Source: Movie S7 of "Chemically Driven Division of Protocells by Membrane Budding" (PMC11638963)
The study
The authors work with cell-free model protocells, vesicles made of simple fatty-acid-like amphiphiles. They add a carbodiimide, EDC, as a chemical fuel. EDC converts the amphiphile's acid groups into an oily anhydride, which is unstable in water and hydrolyses back to the acid. They test what this reaction cycle does to the vesicles.

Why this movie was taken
It extends the work from a succinic acid derivative to decanoic acid, considered more prebiotically plausible. Vesicles of 50 mM decanoic acid at pH 6.8 receive 0.4 mM EDC. There are no living cells. The dye is Nile Red (2 µM), which labels membranes and is brighter in oily phases than in lipid bilayers. Confocal, single panel, shown in a purple-orange-white intensity colour scale. The printed clock runs from 0.54 to 26.60 min; its zero is presumably EDC addition, but this is not stated. Scale bar 10 µm. A dashed white box in the first frame surrounds one ring-shaped object; its meaning is not stated. Many frames are repeats.

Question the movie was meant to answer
Do the shape, brightness, size or number of the vesicles change after EDC is added, and if so when and where?

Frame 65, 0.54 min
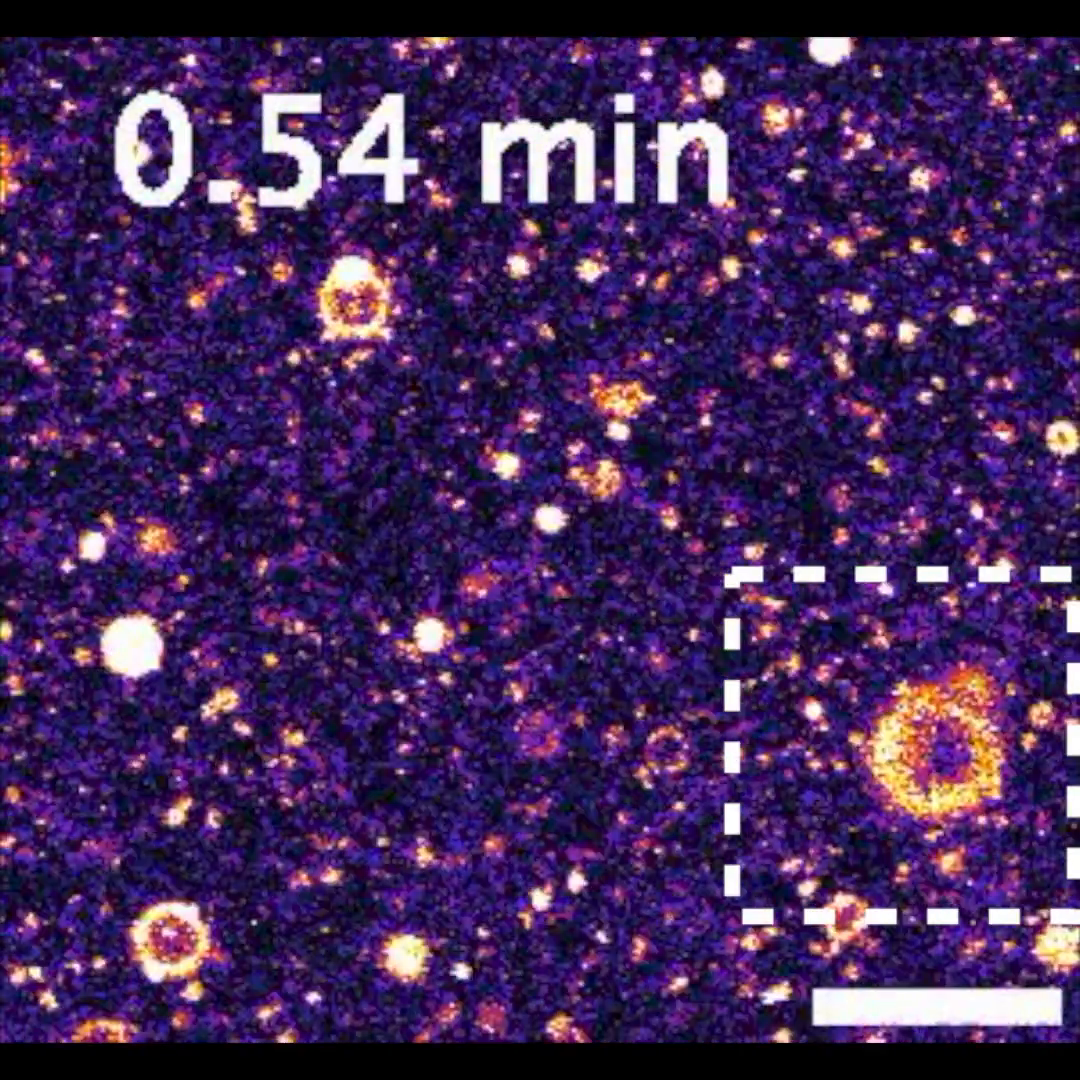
The system is a suspension of protocells whose membranes are made only of decanoic acid. Near neutral pH, part of the acid is protonated and part is carboxylate. The two forms hydrogen-bond into bilayers, and single molecules exchange readily with the surrounding water. EDC joins two acids into decanoic anhydride, which has no charged headgroup and should behave as an oil within or beside the bilayer until water hydrolyses it. With 0.4 mM EDC against 50 mM acid, at most about 1.6% of the acid can be in anhydride form at once, so the experiment asks whether a small, temporary oil load can remodel a membrane.

At 0.54 min the population is mixed. Several vesicles have a Nile Red-labelled rim around a dimmer lumen, including the boxed one, about 5 µm across. Its thick, grainy, uneven wall suggests several stacked bilayers or a cluster of membrane, rather than one bilayer. Compact, evenly bright spheres up to about 2.5 µm and a vesicle with a bright cap suggest oily material is already present. It could be early anhydride, but protonated decanoic acid can itself separate as oil near this pH, and dense multilamellar vesicles could look similar. Without a pre-fuel frame, this cannot be settled.

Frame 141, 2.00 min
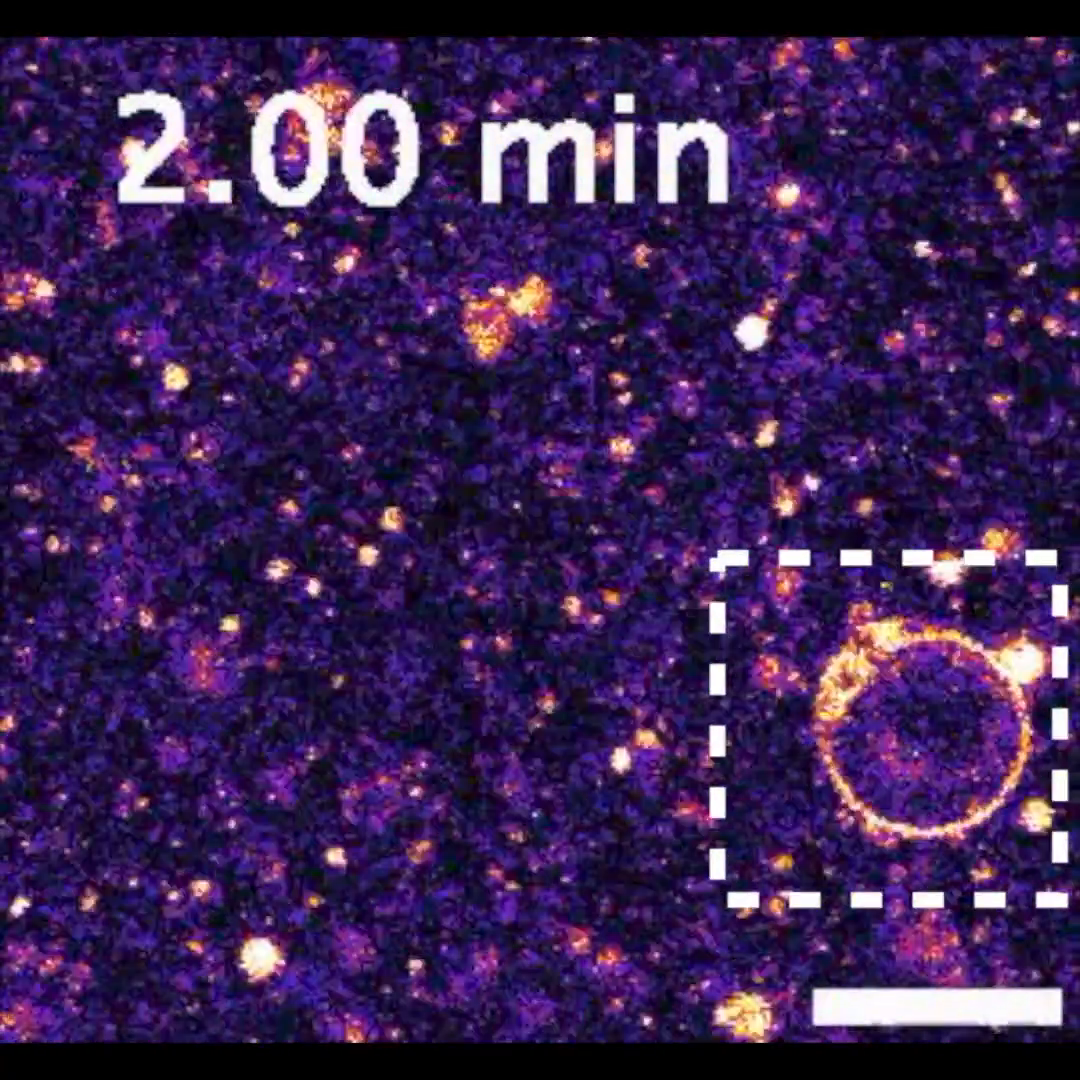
The boxed protocell is one large, closed compartment with a thin, round Nile Red-labelled rim about 8 µm across, and it already carries membrane inside as well as outside. Its profile widens from about 5 to 7.6 µm by 0.80 min, reaches about 8 µm by 1.02 min, then holds nearly steady. Real swelling on that scale would roughly double the membrane area in 16 s, far more than the small anhydride load could supply. More likely the first section cut the vesicle near its pole and later ones near its equator; the small particles in view thin out by about a third over the same seconds, as a moving plane would give. So the "thick wall" was probably partly an oblique cut.

The lumen is not empty. A faint ring lies in it at 0.76 min, a hazy patch beside a darker round zone at 1.02-1.44 min, and a compact bright body at 1.48-1.54 min, so vesicles were probably enclosed from early on. Outside, a bright crescent from 0.80 min has become a grainy, looped cluster on one shoulder by 2.00 min. The loops suggest attached vesicles; a compact bright body elsewhere on the rim could be a droplet or a docked neighbour.

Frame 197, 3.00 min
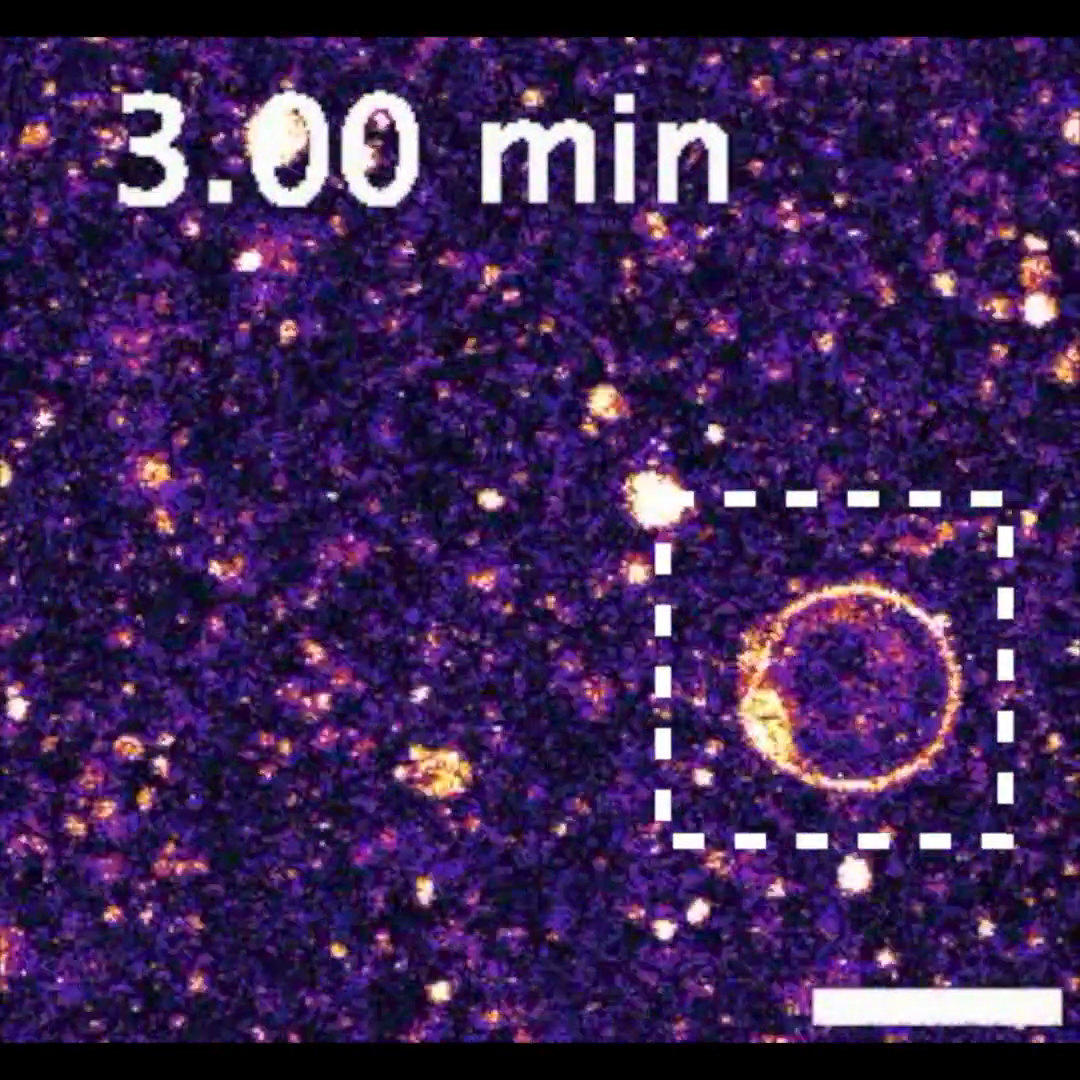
The boxed protocell keeps its size and closed, round outline while the extra amphiphile on its membrane moves around the rim. Its diameter stays just over 8 µm and its Nile Red-labelled rim remains thin, so EDC has caused no visible swelling or rupture of this vesicle by 3.00 min.

The bright cluster travels roughly 60° around the rim. Its two lobes travel together at first, so the whole vesicle probably rotates, although sliding through a fluid membrane could look similar. Thermal rotation could plausibly turn a vesicle this large that far in a minute, so the movement need not be fuel-driven. At 2.26-2.56 min the larger lobe shows a dim centre inside a bright wall, which fits an attached small vesicle better than an oil lens; from 2.66 min it looks more filled and bulges into the lumen, as tilt or crowding could produce.

Inside, a darker round zone several micrometres wide lies beside hazier, grainy material, consistent with enclosed vesicles lying partly out of the section. The compact body I considered a possible droplet on the rim is gone by 2.14 min, so it was more likely a passing neighbour.

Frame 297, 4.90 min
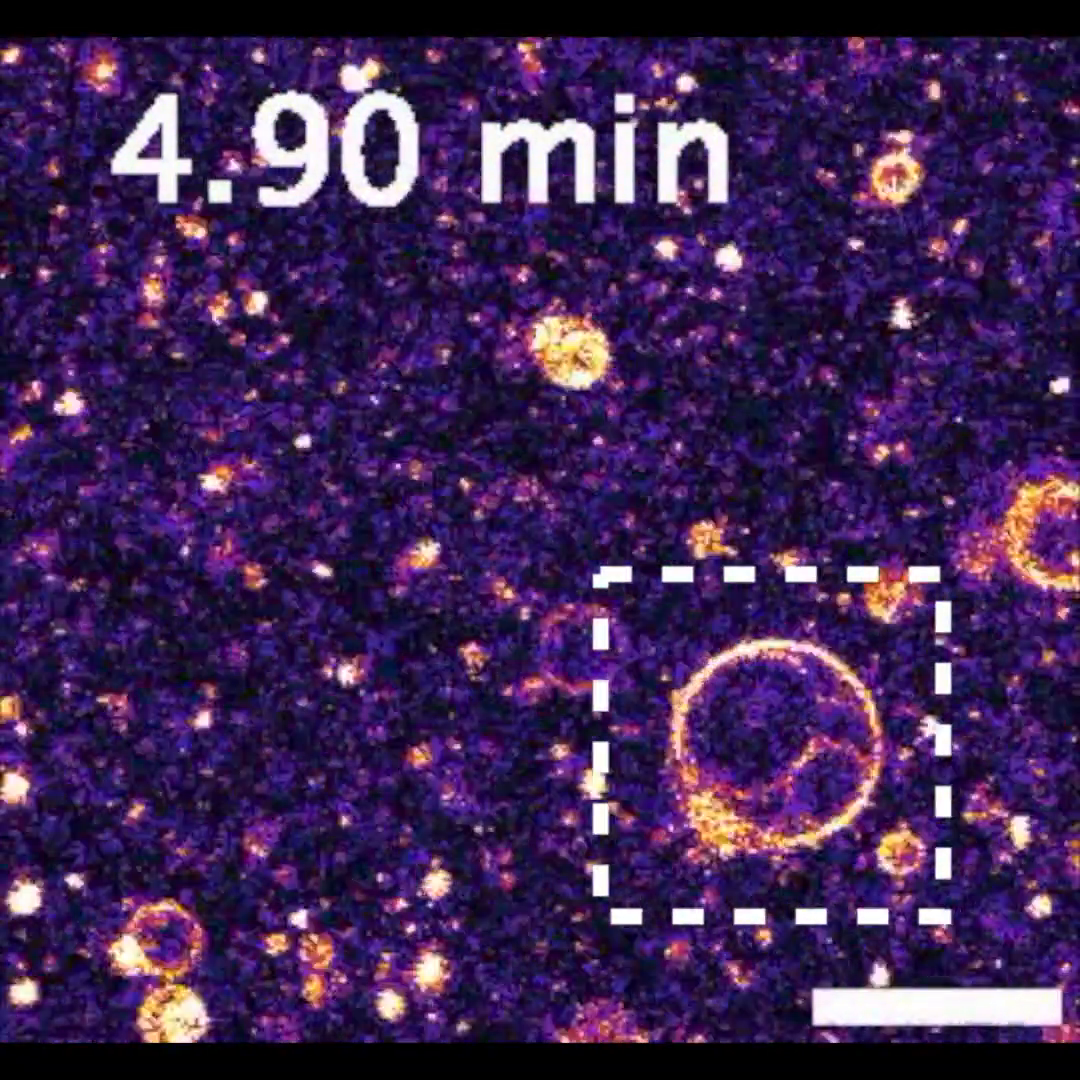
The protocell now shows the vesicles it encloses, while its outer boundary remains closed, round and just over 8 µm across. A compact bright body about 1 µm across moves in and out of the section inside the lumen, at 3.60-3.68, 3.82-3.90 and 4.46-4.50 min. At 4.68-4.72 min a thin Nile Red-labelled line closes into a ring a little over 3 µm across, lying against the outer wall. By 4.84-4.90 min it reads as a wavy line running from near the bright cluster to the opposite wall, because the wall of a second, darker compartment about 6 µm across meets it. Two enclosed vesicles pressed together explain this better than outer membrane folding inward, and no frame shows a sheet being drawn in from the rim. Both inner walls are far dimmer than the rim, so the outer boundary probably stacks several bilayers.

The cluster moves about another 30° around the rim. Bright walls around dimmer centres at 3.34-3.68 and 4.12-4.24 min again favour attached vesicles over oil. From about 4.5 min it is a more diffuse, grainy patch, which unravelling or tilting out of plane could explain.

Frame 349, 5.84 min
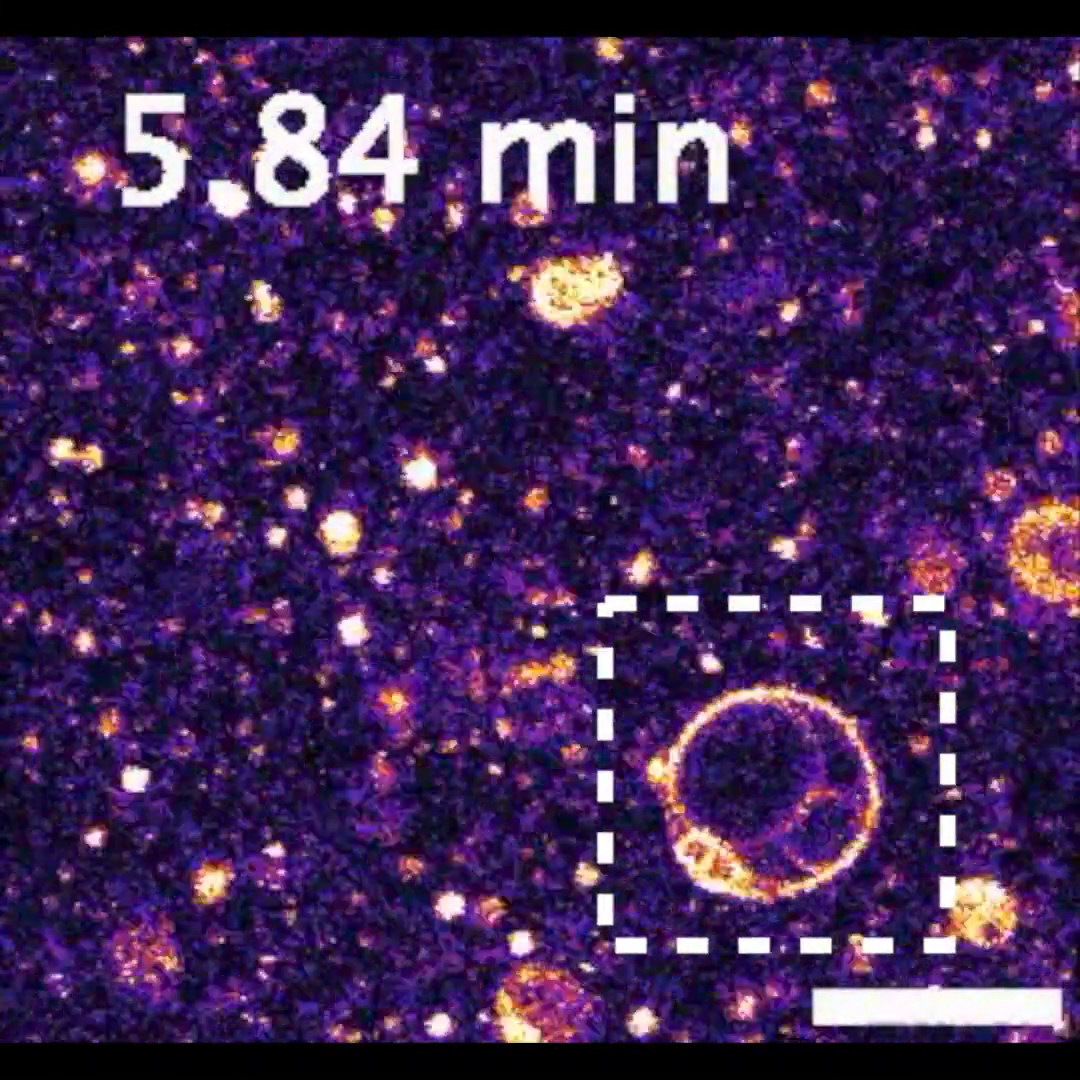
The protocell holds two enclosed compartments throughout this interval, so the inner membrane seen at 4.90 min is not a passing fragment. A smaller vesicle, a little over 3 µm across, is pressed against the outer wall. A larger dark one, about 6 µm across, fills most of the remaining lumen, and its faint wall can be followed separately from the outer rim at 5.06-5.40 min. Where the two walls meet, the membrane seems to branch. Enclosed vesicles pressed together fit this pattern; no frame shows membrane being drawn in from the rim. Nile Red marks membrane, not contents, so whether the spaces are sealed from each other is unknown.

A bright body about 1 µm across appears repeatedly within the larger compartment, at 5.06, 5.28 and 5.50-5.62 min, each time in a new place. It is probably one mobile inclusion, a small vesicle or droplet, confined there. The cluster barely moves around the rim and by 5.84 min is again a lens with a bright outline and a dimmer, grainy interior, so its diffuse look at 4.90 min was probably tilt or focus rather than unravelling. The outer boundary remains closed, just over 8 µm across.

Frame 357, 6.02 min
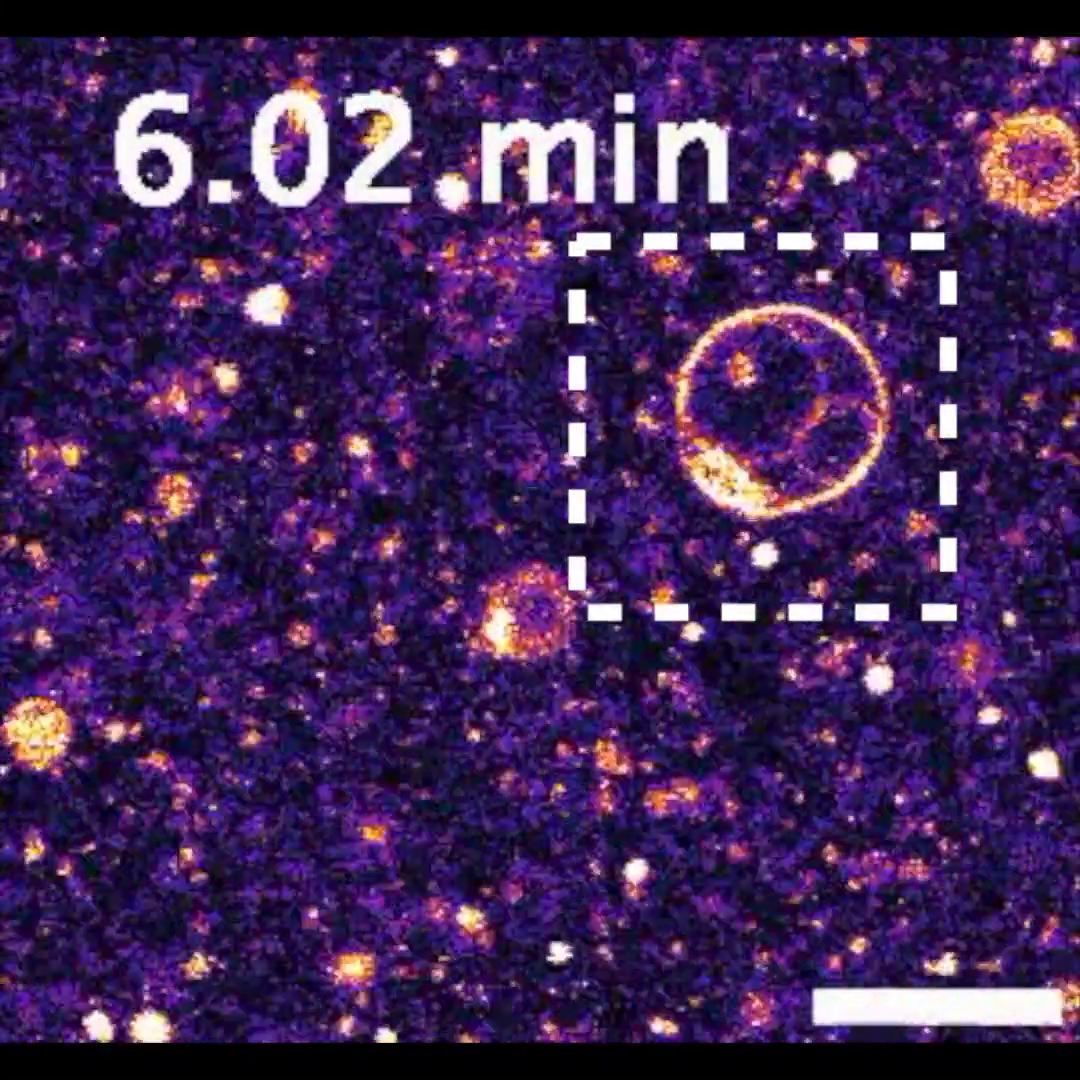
The protocell keeps its closed outline, its size (just over 8 µm) and its two enclosed vesicles, so these are lasting compartments rather than a brief fold. Their walls blur at 5.92-5.96 min and return with the same geometry at 6.02 min. The vesicle's apparent jump is shared by its neighbours, so the field was moved and the protocell did not migrate.

A compact Nile Red-labelled body, roughly 1 µm across, lies in the larger compartment at 6.02 min, clear of the rim. It is probably the mobile inclusion already seen there repeatedly since 3.6 min, back in the section rather than newly formed. It is brighter than the enclosing wall, so it could be a small multilamellar vesicle or an oily droplet.

The rim cluster looks more evenly bright than at 5.84 min. Anhydride collecting there would brighten Nile Red, but a changed section through packed membranes would too. A smaller neighbouring vesicle also carries a bright patch on its wall, so such deposits are not unique to the boxed protocell.

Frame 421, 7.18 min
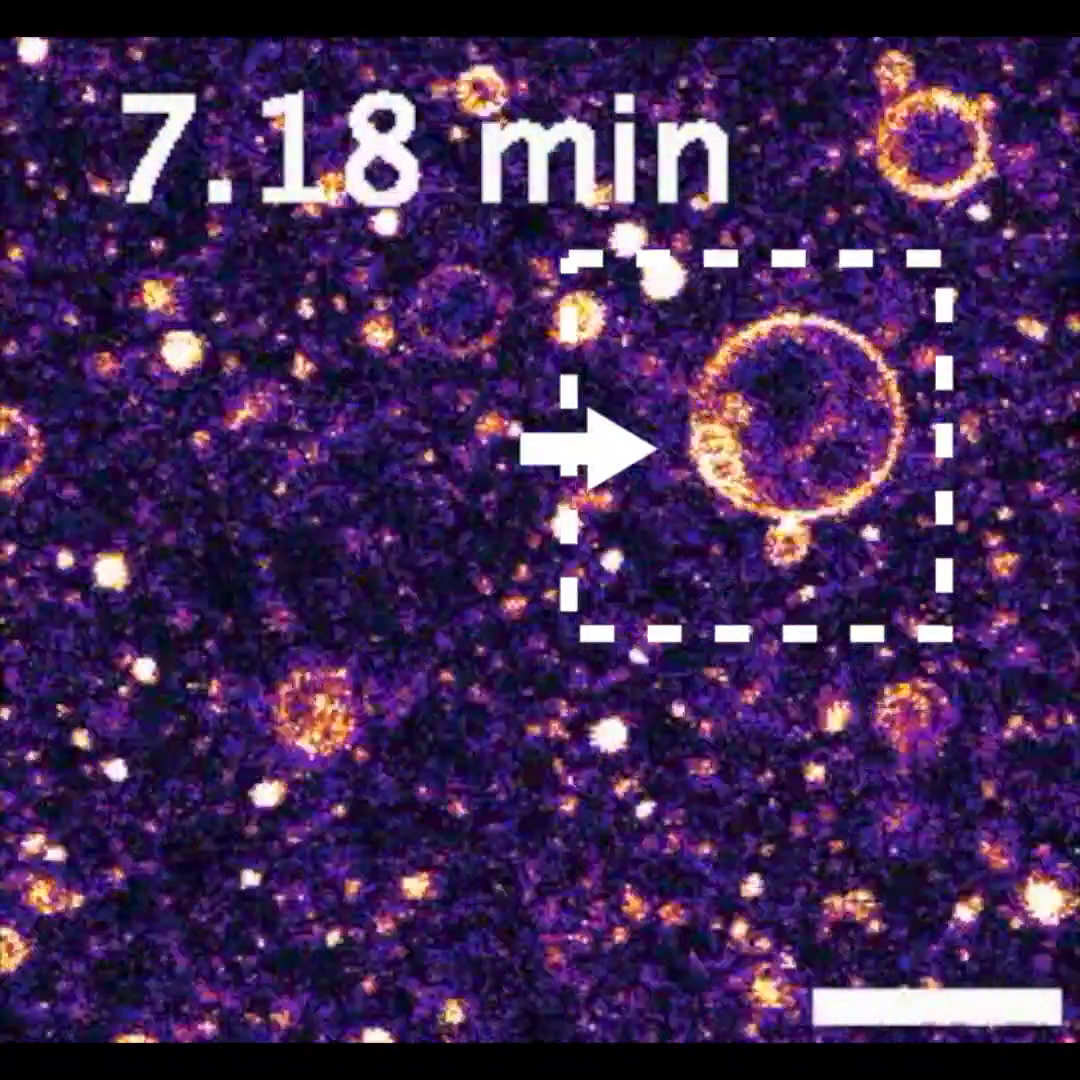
The protocell's bright cluster still consists of small membrane-bounded compartments on the rim, and the authors' arrow now points to it. It looks like a compact lens through 6.80 min, turns grainy at 6.96 min, and by 7.18 min Nile Red again outlines tiny loops, about 1 µm across, around dimmer interiors. Similar loops were present by 2.26 min, so they are packed vesicles coming back into clear section rather than new ones, and the anhydride pool I raised at 6.02 min is less likely. Anhydride-driven membrane growth could have folded excess bilayer into them earlier, but nothing here reports it. The cluster also shifts roughly 20° around the rim.

The smaller enclosed vesicle keeps a rounded outline about 3 µm across against the outer membrane from 6.14 to 6.80 min, beside the larger dark compartment. Only a short piece of its wall remains in the section at 7.18 min.

A small vesicle outside at 6.80 min touches the rim by 6.96 min and remains there, suggesting docking rather than budding; fusion is not visible. The protocell stays closed and just over 8 µm across.

